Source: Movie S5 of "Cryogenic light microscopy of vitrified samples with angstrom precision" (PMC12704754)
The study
The authors shock-freeze samples on electron microscopy grids, move them under vacuum and cold into a fluorescence microscope cooled with liquid helium (about 8 K), and examine the ice, the light emission of fluorescent labels, and the use of these labels for localizing sites on proteins.

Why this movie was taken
It belongs to the characterization of how fluorophores emit under these conditions. Besides organic dyes, the authors tested a far-red fluorescent protein, smURFP (small Ultra Red Fluorescent Protein), in vitrified aqueous solution on an UltrAuFoil (holey gold) grid. There are no cells. Single panel, greyscale: brightness is fluorescence reaching one of two cameras after a polarizing beam splitter, so only one polarization component is shown. The setup uses wide-field red laser illumination (645 nm). No special buffer is used to alter the emission. Recorded at 70 Hz (about 14 ms per frame); the file has 150 frames, no clock is printed, and whether playback keeps every recorded frame is not stated. Scale bar 10 µm.

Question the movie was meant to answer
How does the fluorescence of smURFP in vitrified solution behave over time at low temperature?

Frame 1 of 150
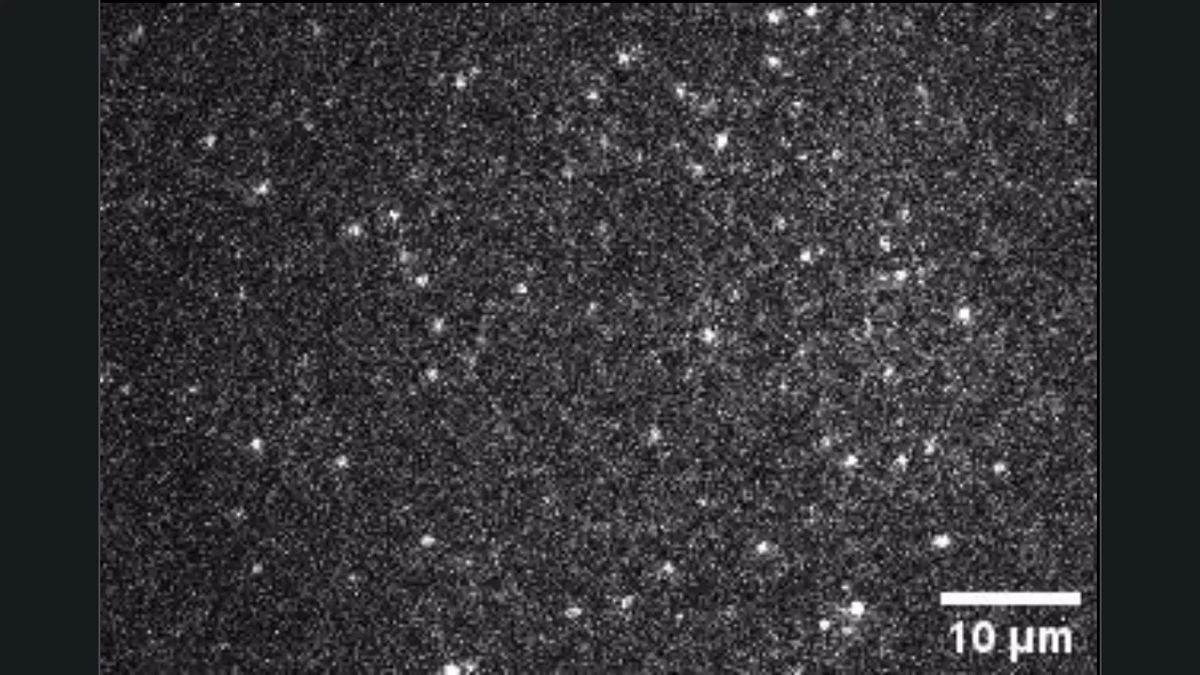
Individual smURFP proteins, or small groups of them, are held in glassy ice and glow as a few dozen scattered, roughly diffraction-limited spots. smURFP was evolved from a cyanobacterial allophycocyanin subunit. It is a homodimer, and each subunit binds biliverdin covalently; this tetrapyrrole absorbs near 640 nm and emits near 670 nm, so the 645 nm laser excites it directly. In warm solution the protein would tumble and diffuse within milliseconds. Vitrification should stop both, fixing each chromophore's position and dipole orientation.

The experiment asks whether emission stays steady near 8 K or switches between bright and dark states. An excited biliverdin can return by fluorescence or enter a non-emitting state, such as a triplet, a charge-separated state or an altered chromophore–protein conformation. Cold should slow thermally driven recovery and large rearrangements, and generally slows photobleaching.

At this moment some emitters are bright while others barely rise above the background. Unequal brightness could reflect dipole orientation, since only one polarization is recorded, as well as uneven illumination, one versus two active chromophores, clustering, or a dark interval within the exposure. Dark molecules may lie between the spots, but a single frame cannot reveal them or show blinking.

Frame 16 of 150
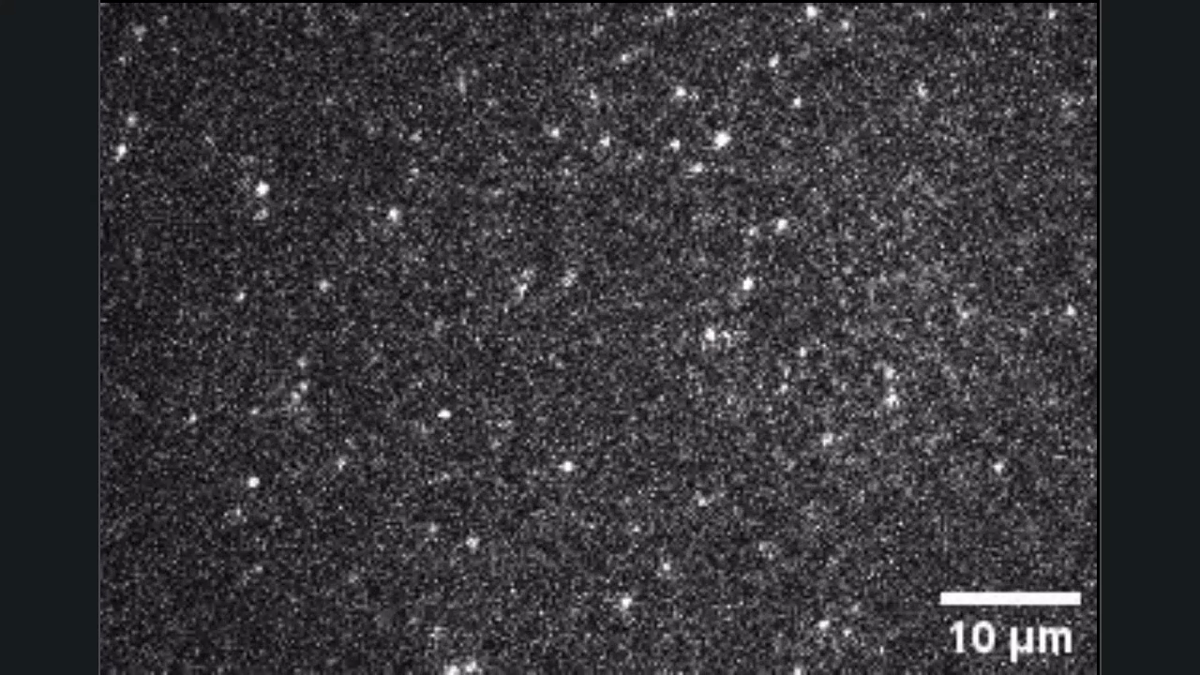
The smURFP emitters are blinking: individual proteins, or small groups, move in and out of dark states while staying locked in the ice. One emitter in the central-right region is dark at first, shines in frames 3 and 6, is absent in frames 9 to 13, and returns at the same place by frame 16. That return argues against permanent bleaching for this emitter, and the fixed position argues against diffusion. Other sites stay visible in most frames. The brightest site, beside the scale bar, is lit at uneven strength through frames 1 to 8, collapses within one exposure at frame 9 and stays dark or very faint to 16. Its breadth suggests several chromophores, but losing nearly all the light at once suggests one dominant emitter or a trap shared by a cluster.

If no frames were dropped, this spans about 0.2 s, so many on and off periods last tens of milliseconds or more. Biliverdin probably enters a triplet or charge-separated state and recovers; static dipole orientation cannot explain switching. As some emitters go dark, others appear, so the active population shows no obvious net loss yet.

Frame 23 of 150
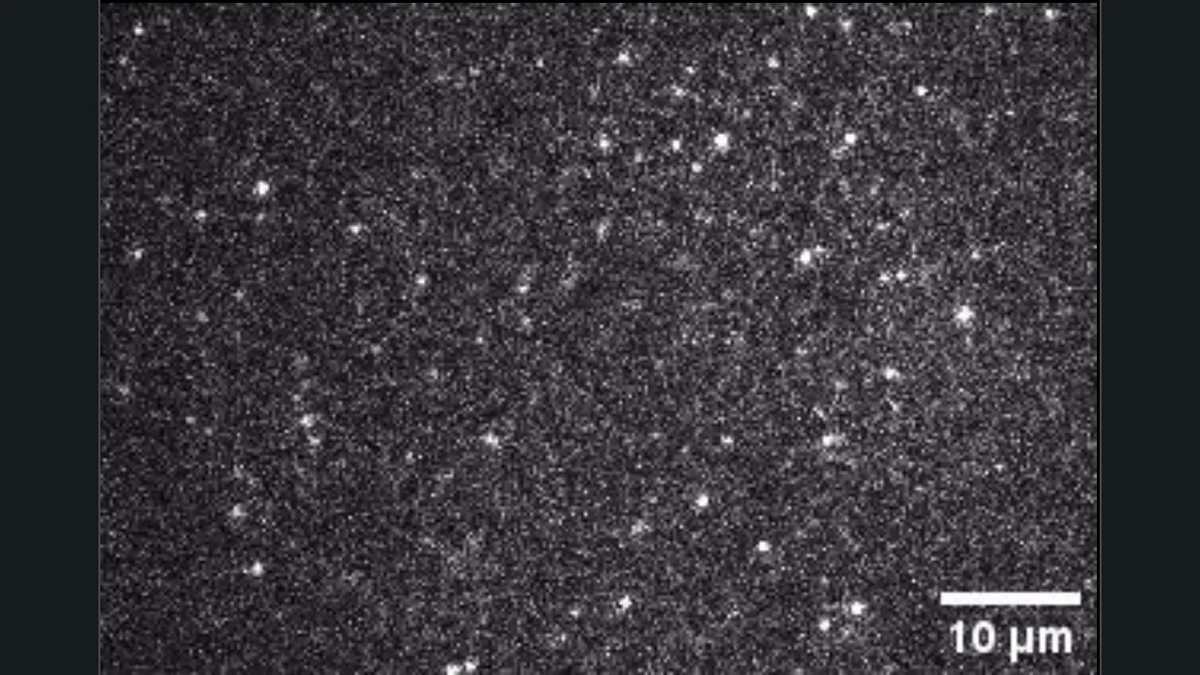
The smURFP emitters keep cycling between bright and dark states, and several switch abruptly rather than fading. One in the lower right, dark in frame 16, is bright by frame 17, peaks at frame 21 and is almost gone in frame 22. Another, in the upper right, appears by frame 19 and stays on. At about 14 ms per frame, these bright periods last at least 50 ms. A third site brightens in frame 17, dims, disappears in frame 22 and flares in frame 23 without moving, so its chromophore is not simply bleached. The site beside the scale bar, dark or faint since frame 9, begins to recover at 23, after about 0.2 s.

Sudden switching fits one or a few chromophores per spot. Intermediate brightness may mean that the dimer's biliverdins switch separately, or blink faster than one exposure. Dark periods spanning several frames seem long for a tetrapyrrole triplet, so charge separation or a trapped conformation is probably likelier than my earlier note implied. Near 8 K, spectral jumps away from the laser line could also silence a chromophore.

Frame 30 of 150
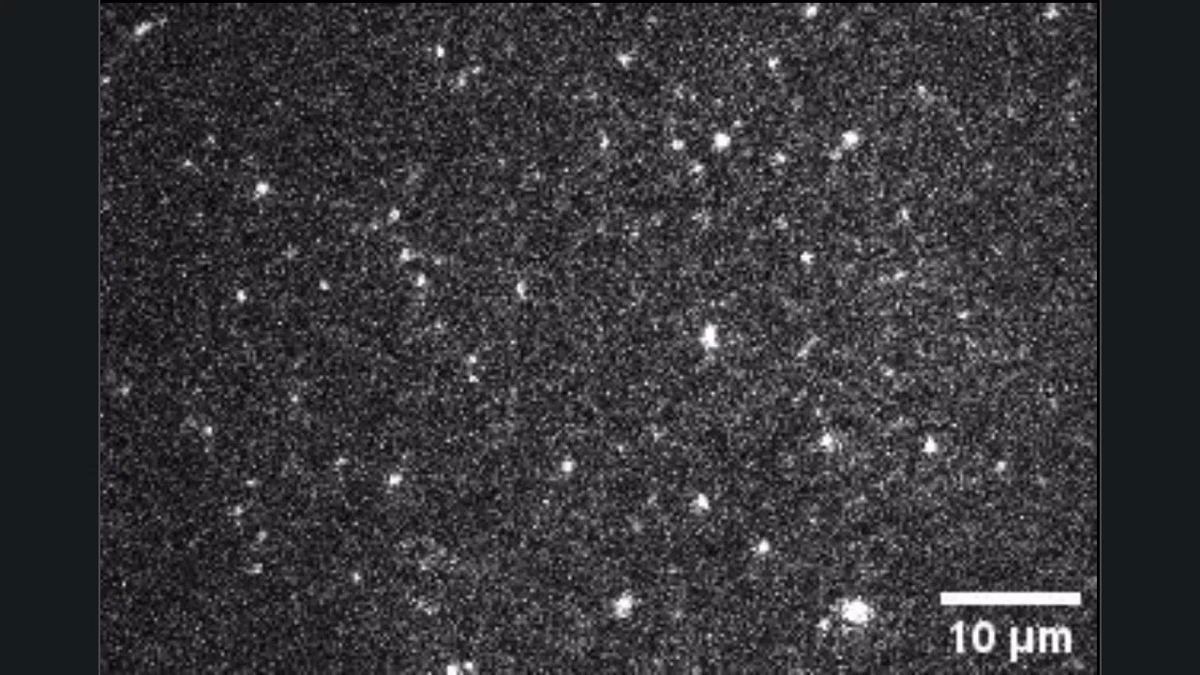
The smURFP emitters keep switching in place, with dark periods of very different lengths. One near the lower right weakens to near background at frames 24 and 28 but is back at the next sampled frame each time, whereas earlier gaps lasted several frames. Such a spread could mean more than one dark state, or charge recombination whose rate varies with each protein's frozen surroundings.

Brightening can also be gradual: a central-right site, indistinct at frame 24, emerges faintly by frames 25 to 27 and strengthens through frame 29. Its elongated spot at frame 30 may be two neighbours on together. The spot beside the scale bar jumps between dim and very bright, dropping at frame 29 and recovering at frame 30, which suggests several chromophores there, perhaps a cluster rather than one dimer. Changing duty cycles within each exposure could produce similar levels.

Several emitters remain lit almost throughout, and losses are matched by new arrivals, so bleaching still does not dominate.

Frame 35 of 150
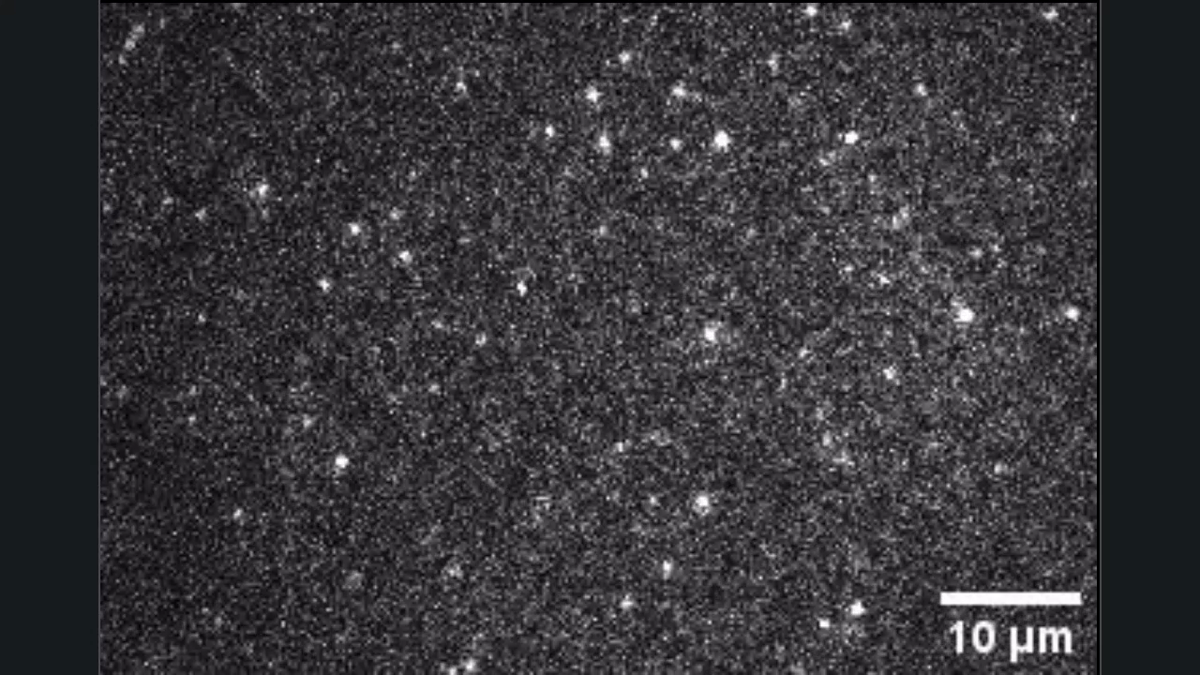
The smURFP emitters now switch on nearly the timescale of a single exposure, so some on and off periods are probably too short to resolve. One in the lower right is bright at frame 30, dark at 31, steady from 32 to 34, then dark again. Another farther up does the reverse, bright at frame 31, missing at 32, and on from 33 to 35. These neighbours share the same ice and laser but switch out of step, so each chromophore appears to enter its dark state independently.

The central-right spot shrinks from elongated to round after frame 30 and stays lit, which supports two close emitters, one now dark. The spot beside the scale bar dims at 31, recovers at 33 and falls again, as expected if several chromophores switch there.

A few sites stay on throughout, perhaps because their frozen pockets disfavour charge transfer. Returning sites show that reversible darkening still prevails over bleaching.

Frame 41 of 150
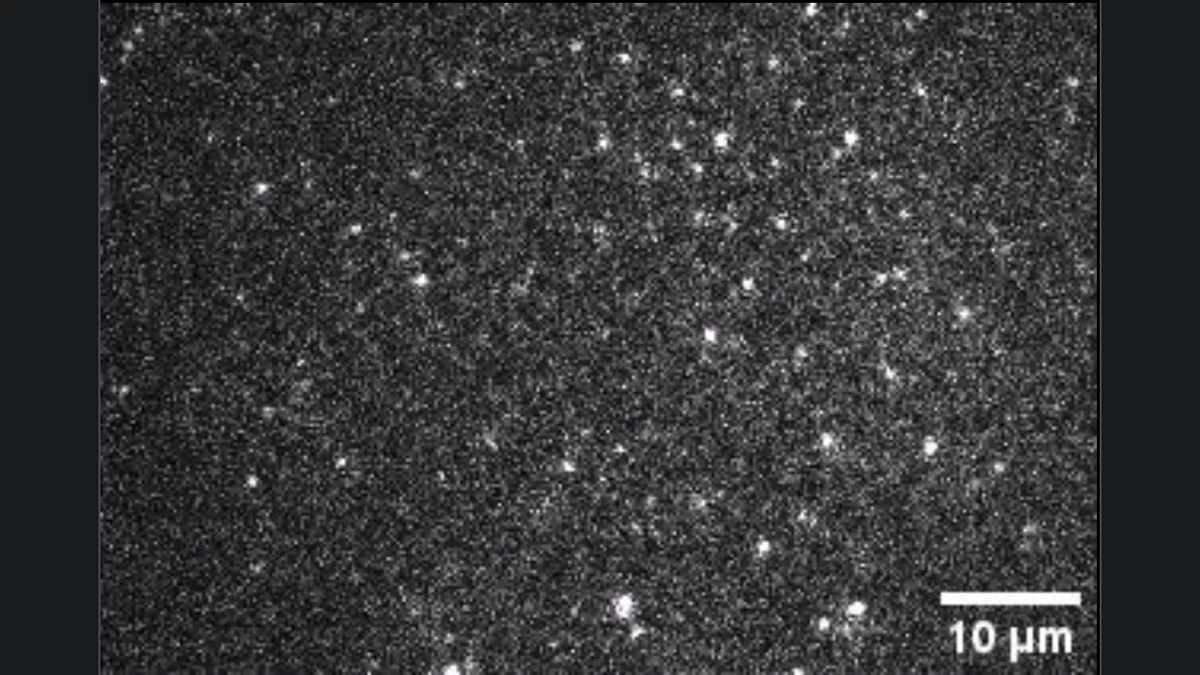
The smURFP emitters continue to blink independently, and one returning neighbour strengthens the two-emitter reading of the central-right spot. That spot stays lit throughout, becomes elongated again at frame 39 and is round by 40. The second emitter was therefore probably only dark after frame 30, not bleached, and the pair lies close to the resolution limit.

The site beside the scale bar jumps at frame 36, stays very bright through 39 and weakens by 40. Several chromophores there probably overlapped in their bright states for about 55 ms. A single molecule alternating between strongly and weakly emitting states is possible, but explains the broad spot less well.

A lower emitter steady from 35 to 39 drops abruptly to near background at 40, while one to its right, dark at 35, is on in most later frames. With arrivals offsetting losses, the proteins appear to exchange between bright and dark states without net depletion.

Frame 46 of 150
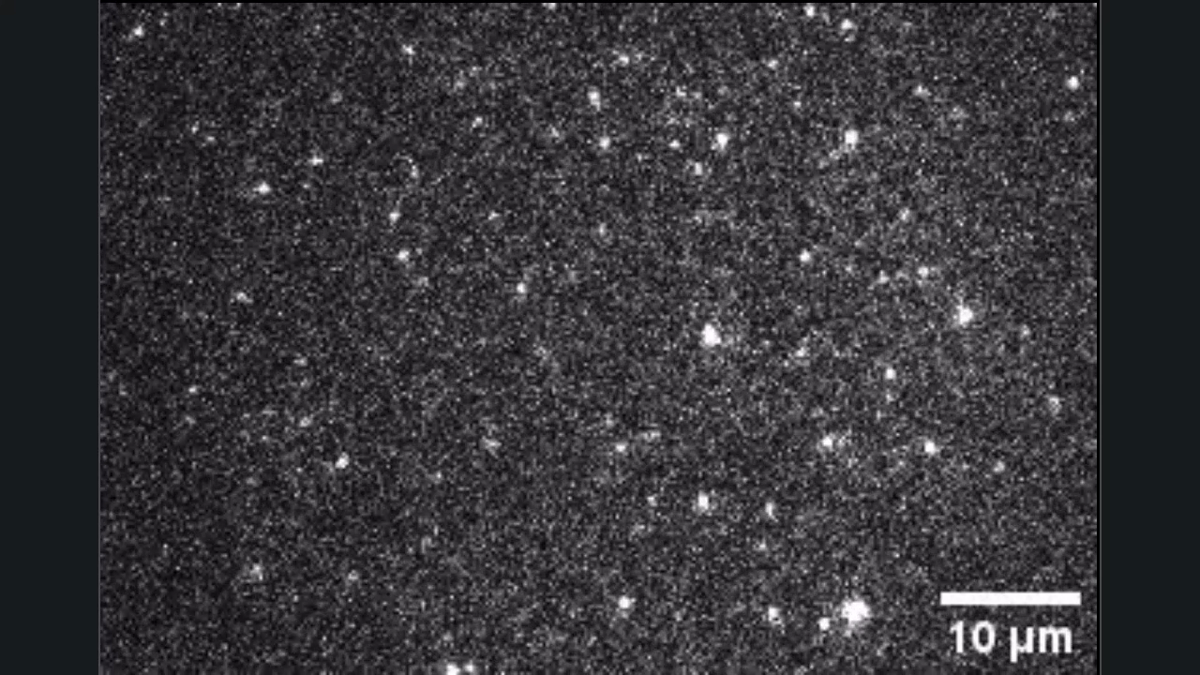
The smURFP emitters keep exchanging between bright and dark states, and several now pass through intermediate levels rather than simply switching on or off. A lower emitter weakens from frame 41 to 43, is indistinguishable from background at 44 and 45, and returns dimmer at 46. To its upper right, another strengthens from faint at 41 and 42 to bright by 45. Such grading fits several chromophores switching separately, or blinking within each exposure.

At frame 44 two right-hand emitters nearly vanish while one close by flares, which argues against a laser fluctuation as the cause. The site beside the scale bar broadens and brightens from 44 to 46, supporting a cluster. The central-right spot, lit throughout, elongates again at 46 as its presumed neighbour returns. Its persistence may therefore partly reflect overlapping emitters, so my idea of protective frozen pockets is only one option. Repeated recovery still points to reversible trapping, with no clear net bleaching.

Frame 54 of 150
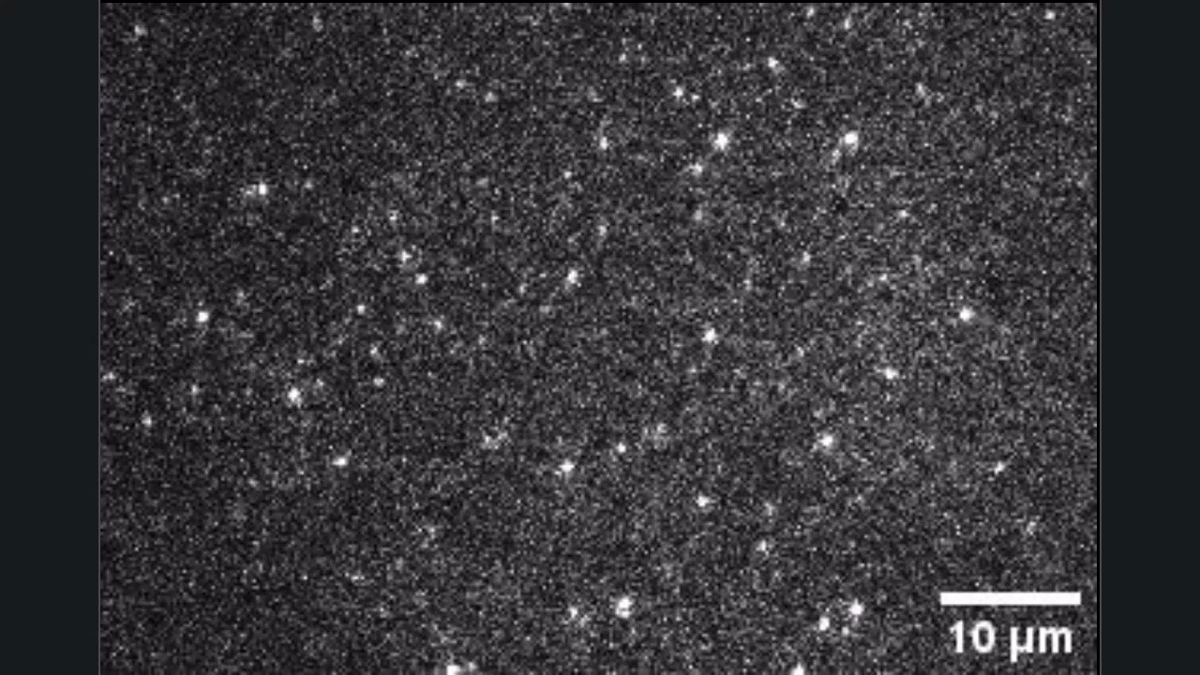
The smURFP emitters that looked most persistent also enter dark states. The central-right spot, bright and elongated through frame 49, weakens at 50, is partly back at 51, is lost at 53 and returns round at 54. Both presumed neighbours can therefore be dark together, and the recovery shows reversible trapping. This weakens my suggestion that frozen pockets protect such sites; they may only make dark visits rarer.

The site beside the scale bar stays very bright from 46 to 53, then loses about half its light at 54 and leaves a small spot at the same place. It showed a similar level at 42 and 43, so one emitter of two or more may have gone dark while another stayed on; blinking within the exposure could look the same. Its breadth may partly reflect brightness and display saturation, so the cluster reading remains uncertain.

Meanwhile an emitter left of the central-right spot appears at 50 and is lit in most later frames, with a dip at 52, and a far-right one dims at 50 and is bright again by 53. Exchange continues, without clear net bleaching.

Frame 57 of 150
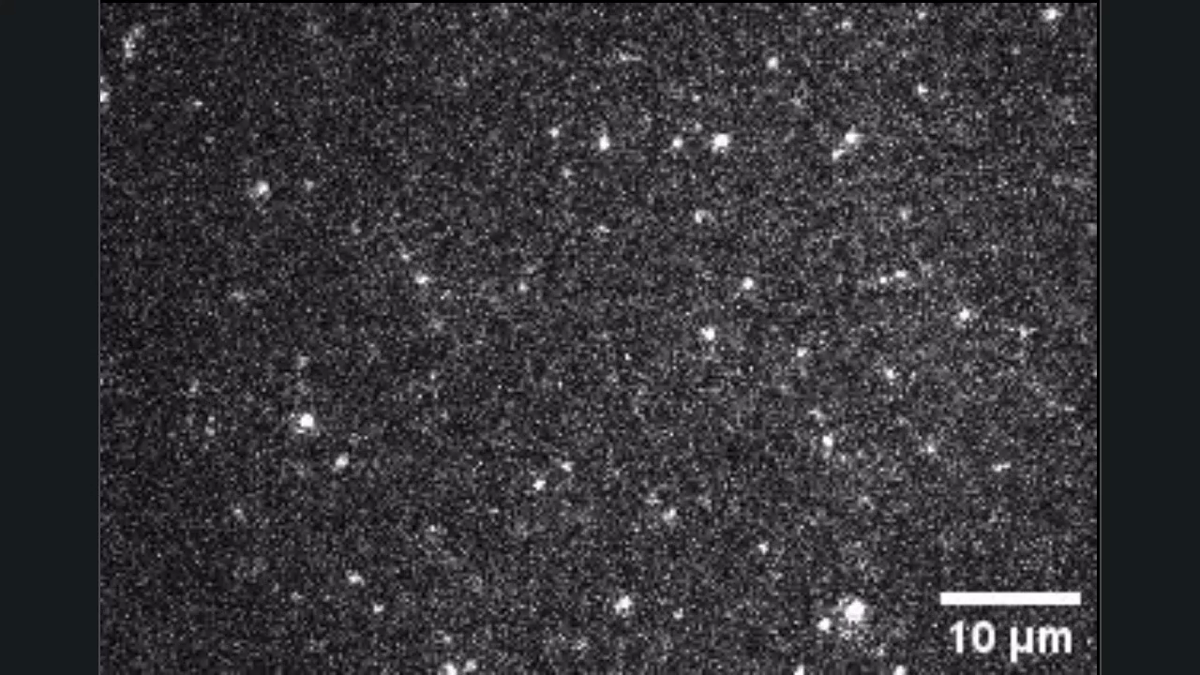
The smURFP emitters keep cycling through brief dark states, and the site beside the scale bar now shows how brief. It was very bright through frame 53, lost about half its light at 54 and is strong again from 55 to 57. One exposure's partial loss and single-step recovery fit one emitter of at least two switching off and on, although switching within the exposure could give the same level.

The central-right emitter similarly weakens at 56 and recovers at 57. Others take longer: one in the lower right is nearly dark at 55 and 56 and back at 57, while a lower-central one vanishes at 55, returns at 56 and brightens at 57. This spread again suggests recovery rates that vary with local surroundings.

One emitter lit from 54 to 56 is nearly gone at 57 as another appears about 2.5 µm away. In glassy ice this is probably a different protein switching on, not movement. Whether the lost emitter bleached cannot yet be told.

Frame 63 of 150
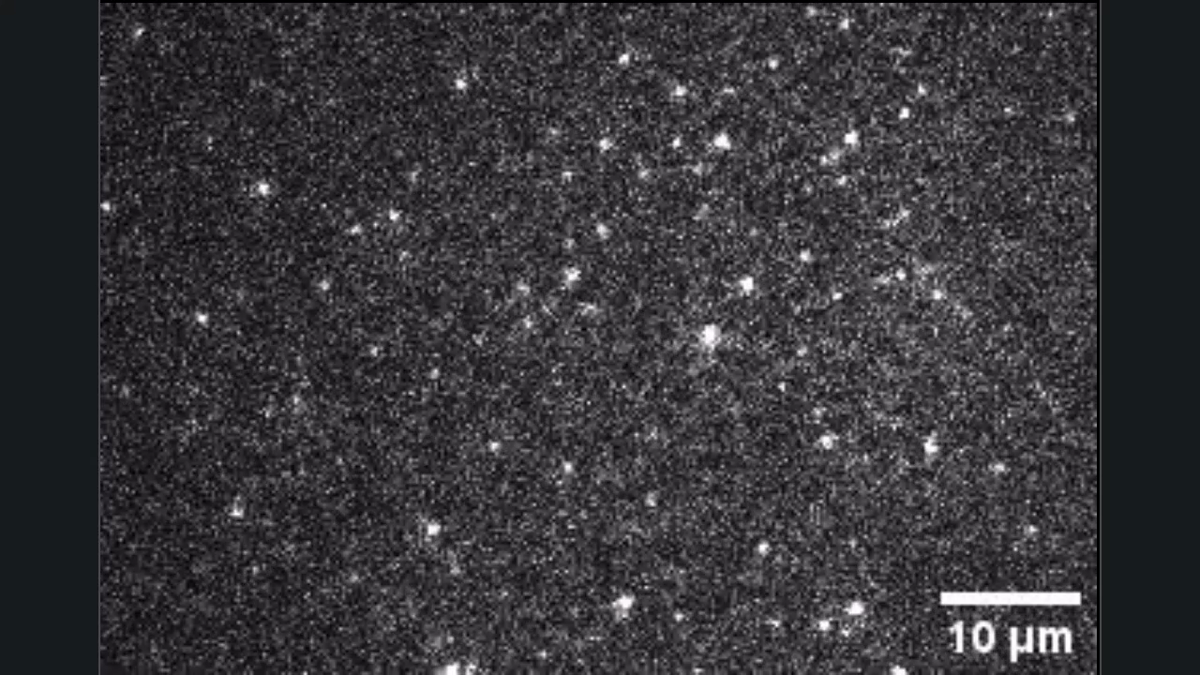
The smURFP emitters still exchange between bright and dark states, and the site beside the scale bar keeps passing through intermediate levels. It weakens at frames 59, 61 and 63 without disappearing, and brightens again at 60 and 62; at 63 it is near the half level seen at 54. Two or more chromophores switching separately could do this, as could dark visits shorter than one exposure.

The emitter just above and right of the central-right spot is lost at 58 and 59, returns at 60 and 61, disappears at 62 and is bright at 63. Such repeated visits point to a reversible dark state. The central-right spot gains strength at 62 and 63 and is longer than at 60 and 61, as expected if its close neighbour has returned. The emitter about 12 µm below it, strong until 56, is weak or dark throughout.

A far-right emitter, bright at 60 and 61, is only faint by 63, while one at lower left, visible from 60, strengthens. Whether the far-right emitter is being trapped or bleached is unresolved, but the active population shows no clear net loss.

